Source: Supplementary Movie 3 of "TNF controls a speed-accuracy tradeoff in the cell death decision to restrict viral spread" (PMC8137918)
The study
The authors combine live imaging of cultured cells and whole mouse corneas with mathematical modelling to study how the cytokine TNF, which macrophages secrete, bears on cell death and herpes simplex virus-1 (HSV-1) infection.

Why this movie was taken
It is one of a set comparing co-culture conditions. Mouse NIH 3T3 fibroblasts were mixed with 50% mouse bone marrow-derived macrophages from TNF knockout mice, activated beforehand with interferon-gamma and lipopolysaccharide, and infected with HSV-1 at MOI 1. The virus carries a fluorescent tag on its capsid protein VP26. Left panel: virus in purple, cell nuclei in cyan (Hoechst). No separate macrophage colour is described. Right panel: the virus from the left panel colour-coded by time of infection, with darker colours for earlier, lighter for later and black for no infection. The printed clock runs from 0.0 to 67.0 h over 135 frames, about 0.5 h apart. Widefield fluorescence; scale bar 100 µm.

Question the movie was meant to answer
With macrophages that cannot make TNF, what happens to the virus signal and the cells over time, and where?

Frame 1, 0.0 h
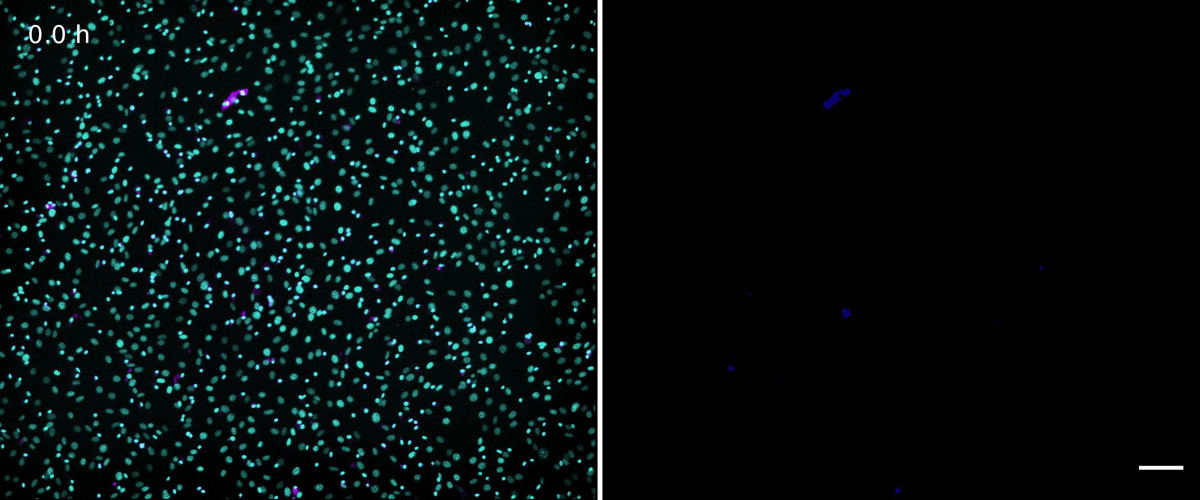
The dish holds a mixed community: NIH 3T3 fibroblasts, which HSV-1 can infect productively, and primed macrophages that lack the TNF gene. Hoechst shows a dense, evenly spread field of nuclei, some larger, oval and mottled, others small, compact and bright. The larger ones are probably fibroblasts and the compact ones macrophages. No marker separates them, but compact nuclei are rare in the study's companion dish of fibroblasts alone.

In HSV-1 infection generally, capsids deliver DNA to the nucleus, and genes switch on in an immediate-early, early, late cascade. VP26 is a late capsid protein, so strong signal reports a cell already building capsids, several hours after entry, and not entry itself. Progeny then infect neighbours. Activated macrophages normally secrete TNF, which can drive receptor-bearing cells toward death or, through NF-κB, toward survival and inflammatory genes. Here that source is removed, while interferon-gamma/LPS priming leaves other outputs, such as nitric oxide (PMC1215526), possible. The test is how far infection spreads and how cells fare without macrophage TNF.

At the start, almost no cell registers as infected: the infection-time map is black except for one elongated clump and a few specks. If the clock starts near inoculation, these are too early for new VP26. The clump covers several compact nuclei, so it is probably cell-borne, perhaps virus or autofluorescent material taken up by macrophages. The faint signal beside many compact nuclei may likewise be macrophage autofluorescence.

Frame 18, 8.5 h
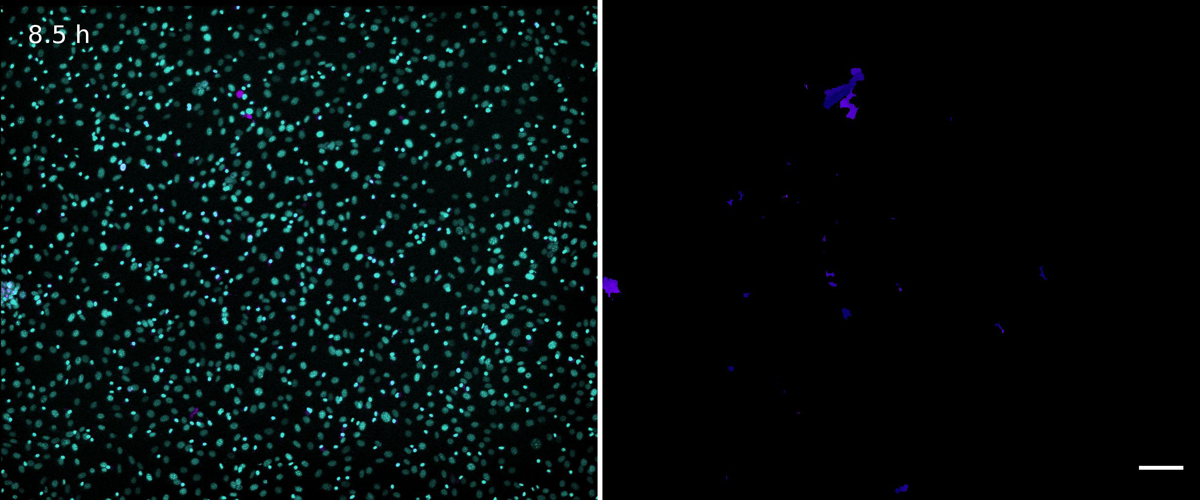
Infection has barely begun at the level of capsid production: almost every cell remains VP26-negative and the uninfected layer is still growing. Separated pairs of condensed chromosomes mark dividing cells, probably fibroblasts, and countable nuclei rise from about 1,400 to 1,550. Hoechst per nucleus falls meanwhile, as expected if division dilutes the dye, though bleaching could add. The early clump stretches, separates into two bodies briefly joined by a thin strand, then rounds up and moves, so the signal is carried by living cells, possibly macrophages that engulfed virus or debris. The time map keeps every place signal has been, so much of its growth here traces their movement rather than newly infected cells.

A different event occurs at the left edge. Dim nuclei are tightly packed there by 3 h, and VP26 signal builds over them between about 4.5 and 8.5 h, which fits late viral gene expression. Such crowding is probably virus-driven fusion into a syncytium. Macrophages are not needed for it, since the same packed groups form in the companion dish of fibroblasts alone, though no membrane marker proves fusion. A smaller packed group, still largely VP26-negative, appears near the motile cells by 8.5 h, and a lone round cell left of centre turns VP26-positive by then.

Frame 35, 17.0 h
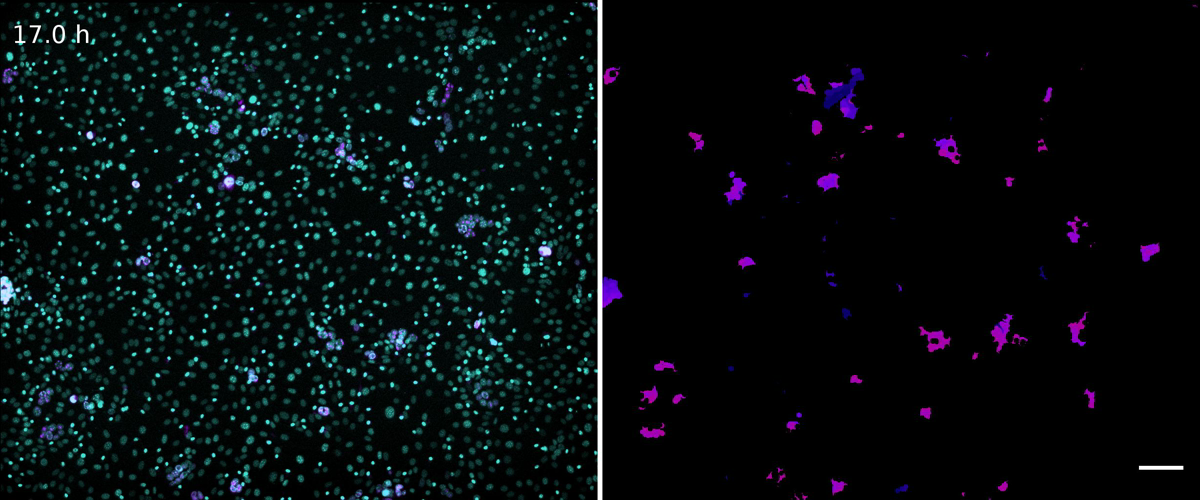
Infection now enters its visible late phase at many separate sites. Dozens of small VP26-positive foci appear across the co-culture, mostly after 11.5 h, rather than as one front spreading from the left-edge focus. That scatter suggests cells infected independently, with unequal lags before late gene expression, though released virus seeding distant cells could add to it.

Many foci follow the same order: dim nuclei draw into a tight group, then VP26 rises over them. The packed group near the motile cells, largely negative at 8.5 h, turns positive by about 13 h. This strengthens the case for virus-driven fusion of fibroblasts into syncytia, still unproven without a membrane marker. One group packed by about 9 h gains VP26 from about 10 h and contracts into a bright, round body by 14 h, probably cytopathic rounding. It stays bright and has a VP26-positive neighbour by 17 h, so rounding has not visibly stopped it acting as a source. The lone round cell to its left, positive since 8.5 h, has no positive neighbours.

Other foci also gain VP26-positive neighbours by 17 h, consistent with local spread. Most nuclei remain VP26-negative, and VP26-negative cells are still dividing, so new hosts are being added while infection is rare.

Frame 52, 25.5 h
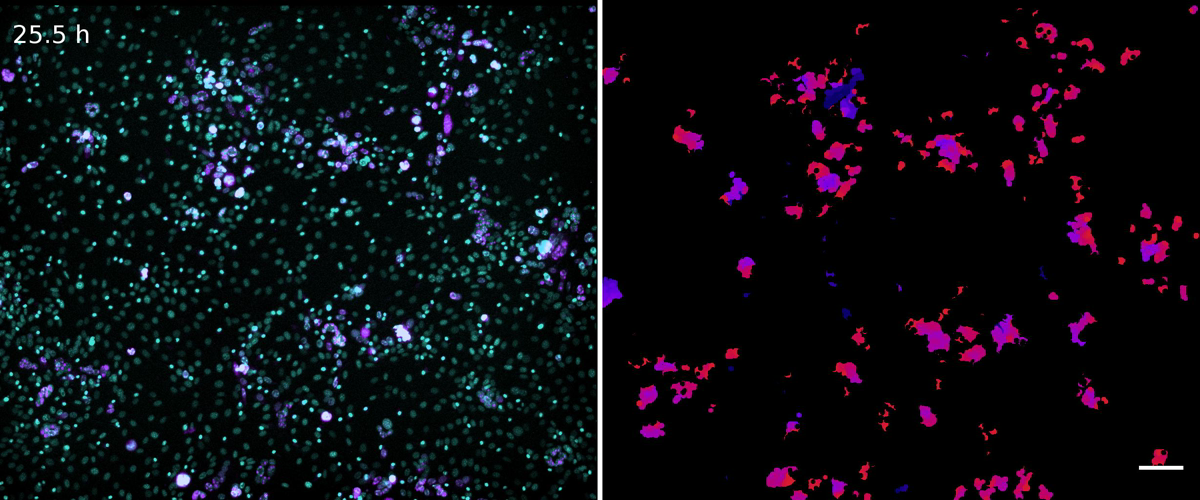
Infection moves into a second round, now dominated by local spread. The number of VP26-positive cells rises steadily from 18.5 h and fastest after about 22.5 h, and most new cells appear as halos around foci that were already positive by 17 h. That spacing of roughly 8–10 h fits one HSV-1 replication cycle, with progeny probably passing by cell contact or short-range release. The centre of the field, which had no strong foci, stays largely negative, so long-range seeding seems weak so far.

Foci differ in outcome. The one that rounded up by 14 h remains bright and is now ringed by VP26-positive cells, so early rounding does not prevent transmission. To its left, the lone round cell positive since 8.5 h still has no positive neighbours, and nor does a small group below it that contracts by about 21 h. Neither fades, so these producers may release little virus, or cells nearby may have resisted it. The left-edge focus rounds into a bright mass and leaves view by about 21 h, through detachment or movement, and survives only in the cumulative map.

Bright, compact nuclei become concentrated in the largest clusters, either macrophages gathering or infected nuclei condensing. Most cells outside the clusters remain attached and VP26-negative.

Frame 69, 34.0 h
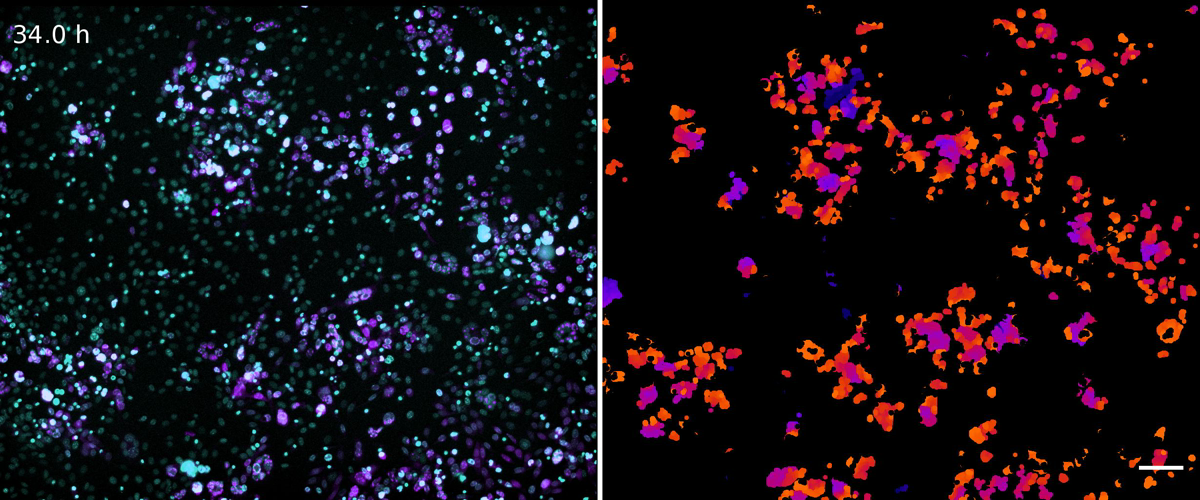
Infection is now spreading cell to cell, and the separate foci are growing into broad, partly merging plaques. New VP26-positive cells appear mainly beside older ones throughout the interval, linking neighbouring clusters in the upper half and along the right side. The central region still holds a populated, mostly VP26-negative layer, so susceptible cells remain and proximity to producers still seems to limit visible late infection. Faint VP26 signal at the lower right, rising since about 31 h and largely absent from the map, probably marks cells just entering late gene expression.

Several new groups form rings or tight rosettes of VP26-positive nuclei, further supporting syncytium formation.

Older infected cells are probably dying behind the advancing edges. Some bright, rounded bodies shift from VP26-dominated to Hoechst-dominated signal around 30 h, as expected if dying cells lose capsid protein and their DNA condenses or takes up more dye. The two isolated foci left of centre still have not built plaques, although each has been VP26-positive for about a day. The lower one keeps its signal until 33 h and then disappears within half an hour, probably by lysis or detachment, while the lone round cell stays bright. Even without macrophage TNF, then, a few foci fail to spread, although most do.

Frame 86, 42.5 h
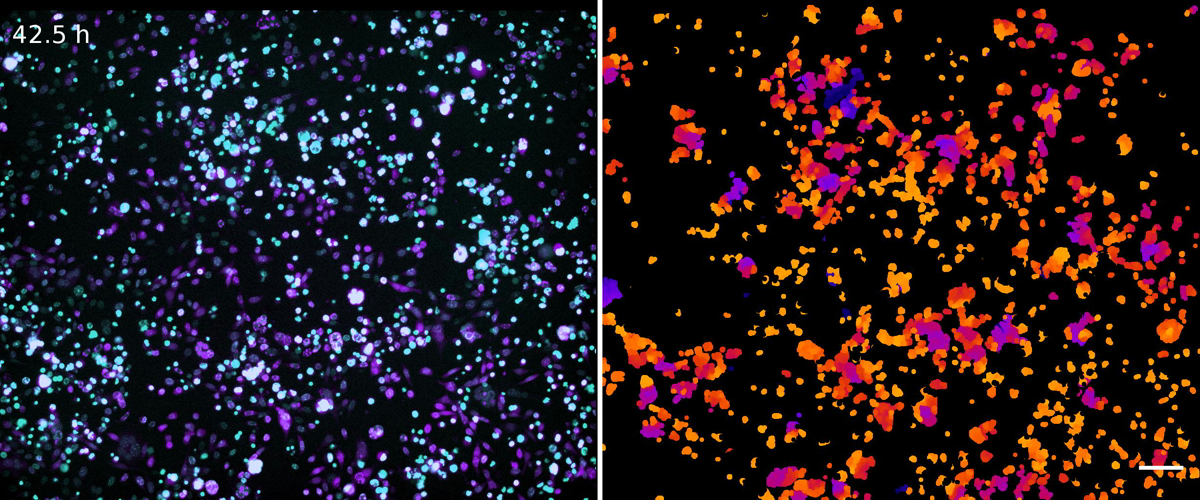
Infection breaks out of the plaques and reaches cells throughout the remaining layer. The faint lower-right cells become strongly VP26-positive first, confirming that they were entering late gene expression. Scattered cells across the central gap then turn faintly positive almost together, from about 35–36 h, and their VP26 climbs steeply from about 37.5 h. The map records most of them only after 39 h.

Many newly positive cells stand apart from older ones, so infection is no longer confined to the edges of plaques. Virus released by the large second-round population probably seeds them through the medium. Because VP26 appears hours after entry, many were probably infected while the centre still looked clean, around 26–32 h if the lag resembles that of the first foci. Drifting or rounding cells also add patches to the cumulative map.

The older upper plaque becomes dominated by bright, compact Hoechst-stained nuclei, strengthening the case for cell death behind the front. The lone round cell that never spread swells and turns Hoechst-dominated at 34.5–35.5 h. Centrally, dim oval nuclei give way to VP26-positive cells, suggesting that uninfected fibroblasts are running out. The upper-left margin still has few positives. Without macrophage TNF, neither infection nor cytopathic damage is being contained.

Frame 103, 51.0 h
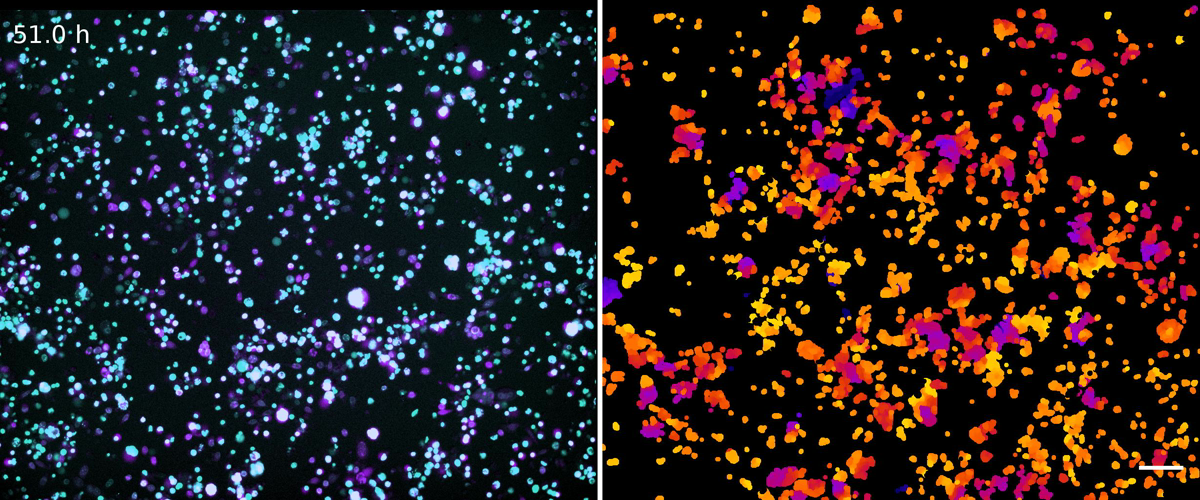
The culture moves from spread into collapse, as cells infected in the last wave reach the end of the lytic cycle. At 42.5 h many central and lower cells were elongated or oval with diffuse VP26. They shrink progressively, fastest after about 47 h, and by 51 h most are small, round, bright Hoechst-positive bodies, many still carrying VP26. That is roughly 8–12 h after VP26 appeared, so death probably follows capsid assembly, too late to deny the virus its progeny. Lytic cytopathic damage is the likeliest cause, though other macrophage products such as nitric oxide could contribute.

Infection still reaches a few remaining cells. Weakly VP26-positive cells near the left edge draw together by 47–48 h, register on the map and then round up. Many other late map additions border older patches and may be rounding or shifting cells rather than new infections. With few dim oval nuclei left, spread is probably limited by host supply. The upper-left margin remains sparsely VP26-positive, possibly macrophage-rich or already dying.

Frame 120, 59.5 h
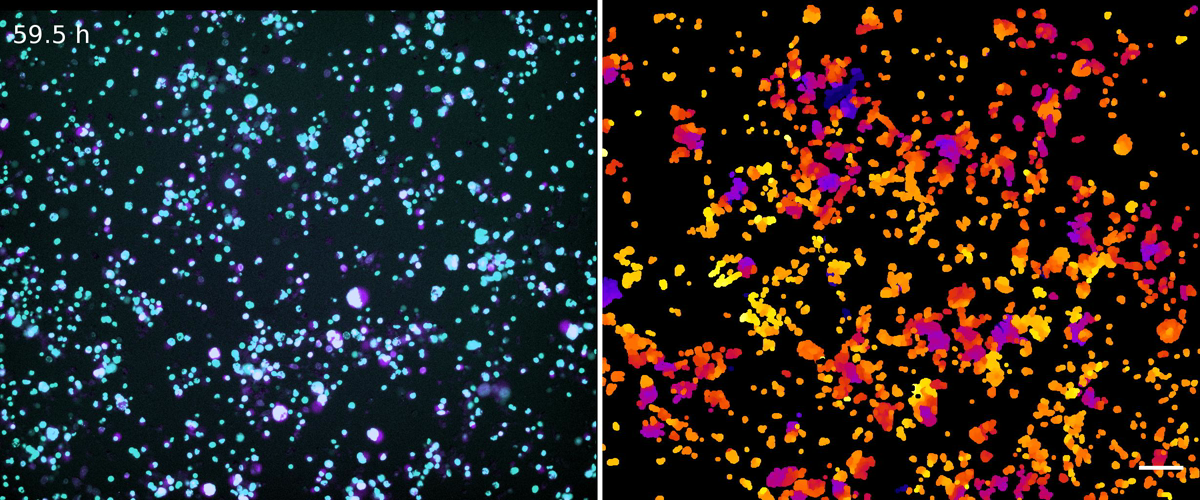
The culture is finishing its lytic collapse, and infection has almost nowhere left to go. The last VP26-positive cells that were still spread or spindle-shaped left of centre round up or disappear one by one, mostly by about 55 h, with a final elongated one lost by 58 h. One lobed VP26-positive cluster there condenses by 54 h into a compact, Hoechst-bright body, probably a dying syncytium.

Across the field, VP26 fades relative to Hoechst, extending the shift first seen around 30 h. Dying cells probably stop making capsid protein and leak or degrade it while their chromatin condenses and takes up more dye, though bleaching could contribute.

The infection map gains little. Its main additions, left of centre, coincide with VP26-positive cells drawing into tight groups, so I read most as contraction and drift rather than new infection. This supports host exhaustion as the limit. Whether any macrophages survive cannot be told without a viability or lineage marker.

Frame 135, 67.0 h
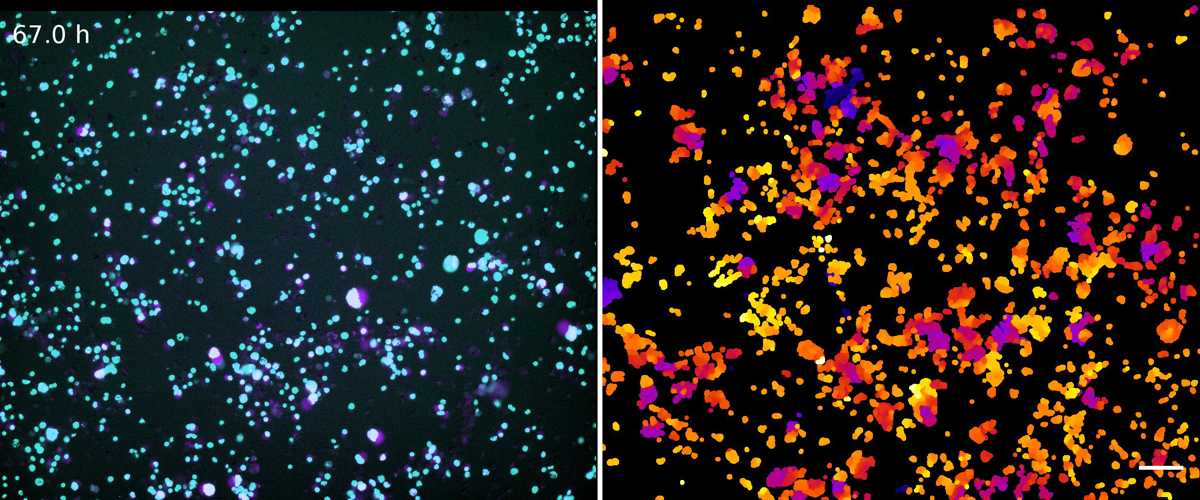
Infection has run its course, and what remains is the slow breakdown of dead or dying cells. No spread-out infected cells reappear. Most compact Hoechst-bright bodies stay in place, but about a quarter disappear or move and countable nuclei fall from about 1,000 to fewer than 900. Hoechst haze between cells also keeps rising, so bodies are probably rupturing and releasing stained contents as well as detaching. That haze is absent from the companion movie with wild-type activated macrophages, where most of the layer stays intact.

The infection map gains only a few spots, mostly left of and below centre. One coincides with a VP26-positive body that shifts slightly around 63 h, another with a Hoechst-bright clump that arrives abruptly at the end, so both are probably displacement rather than new infection.

Two of the last strongly VP26-positive clusters below centre lose their signal, one by about 60.5 h and the other within half an hour near 62 h. Loss that fast fits membrane rupture and leakage. Some lobed Hoechst-positive clusters round into smooth, swollen bodies, perhaps syncytial nuclei merging as their envelopes fail. A few large bodies keep strong VP26, so loss is uneven and not simply bleaching.

Without macrophage TNF, infection therefore ended only after near-total cytopathic damage, consistent with host exhaustion. This movie alone cannot show what TNF would have changed.

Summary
HSV-1 makes late capsid protein VP26 hours after entry, and progeny then infect other cells. Here, fibroblasts shared the dish with primed macrophages unable to make TNF. Until about 8.5 h the layer stayed almost entirely VP26-negative, and uninfected cells kept dividing, so countable nuclei rose by about a quarter to a peak near 18 h. By 17 h dozens of scattered foci had appeared, many over tightly grouped nuclei that are probably syncytia. From about 18.5 h infection spread mainly to neighbours, building partly merging plaques by 34 h, while the centre stayed largely negative. From about 35–36 h scattered cells turned positive across that gap almost together, probably seeded through the medium several hours earlier. Most infected cells then shrank and rounded, fastest after 47 h, and by 51 h few intact-looking nuclei remained. By 67 h the culture was a thinned population of compact Hoechst-bright bodies with fading VP26. Spread probably stopped because susceptible cells ran out, and death came too late to prevent capsid production.

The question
With TNF-deficient macrophages, VP26 signal starts in scattered foci (17 h), expands around them (34 h), then appears across most of the field as cells round up (51 h). The map changes little by 67 h, when it covers about 27% of the field, while VP26 fades from many bodies and Hoechst-bright remnants persist. The upper-left region accumulates the least infection signal. The movie answers what happens and where clearly for virus, but only partly for cells: death is inferred from morphology, macrophages are unmarked, and cumulative map patches include movement and contraction. The effect of macrophage genotype needs the companion movies. With wild-type activated macrophages, foci also appear by 17 h, but the map ends near 4% and most of the layer stays VP26-negative. With naive macrophages or none it reaches about 25–26%, as here. This fits macrophage TNF being needed to contain spread, but each condition is one field, and adding or blocking TNF would test it directly.

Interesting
First, nuclei often gather before VP26 rises over them (8.5–17 h). Virus-driven fusion of fibroblasts is likely, because the same groups form in the companion dish without macrophages. I am fairly confident. A membrane label, or blocking viral glycoprotein-mediated fusion, would prove it.

Second, two early foci left of centre, a lone round cell and a small group, stay VP26-positive for about a day without building plaques by 34 h, while another that rounded by 14 h gained a full halo. Rounding alone therefore does not decide the outcome. The failed producers may have released little virus, or local interferon or nitric oxide may have protected neighbours without TNF. Confidence is low, since only two such foci were followed. An interferon-response reporter, interferon-receptor blockade and nitric oxide synthase inhibition would test this.

Third, spread changes from local to dispersed around 35–42 h. Contact-dependent spread may give way to seeding by released virus once producers are numerous, with entry several hours before VP26 appears. I am moderately confident, since delayed earlier infections could look similar. Neutralising antibody or a viscous overlay added by about 24 h should suppress distant infections while sparing contact spread, and virus in the medium should rise beforehand.

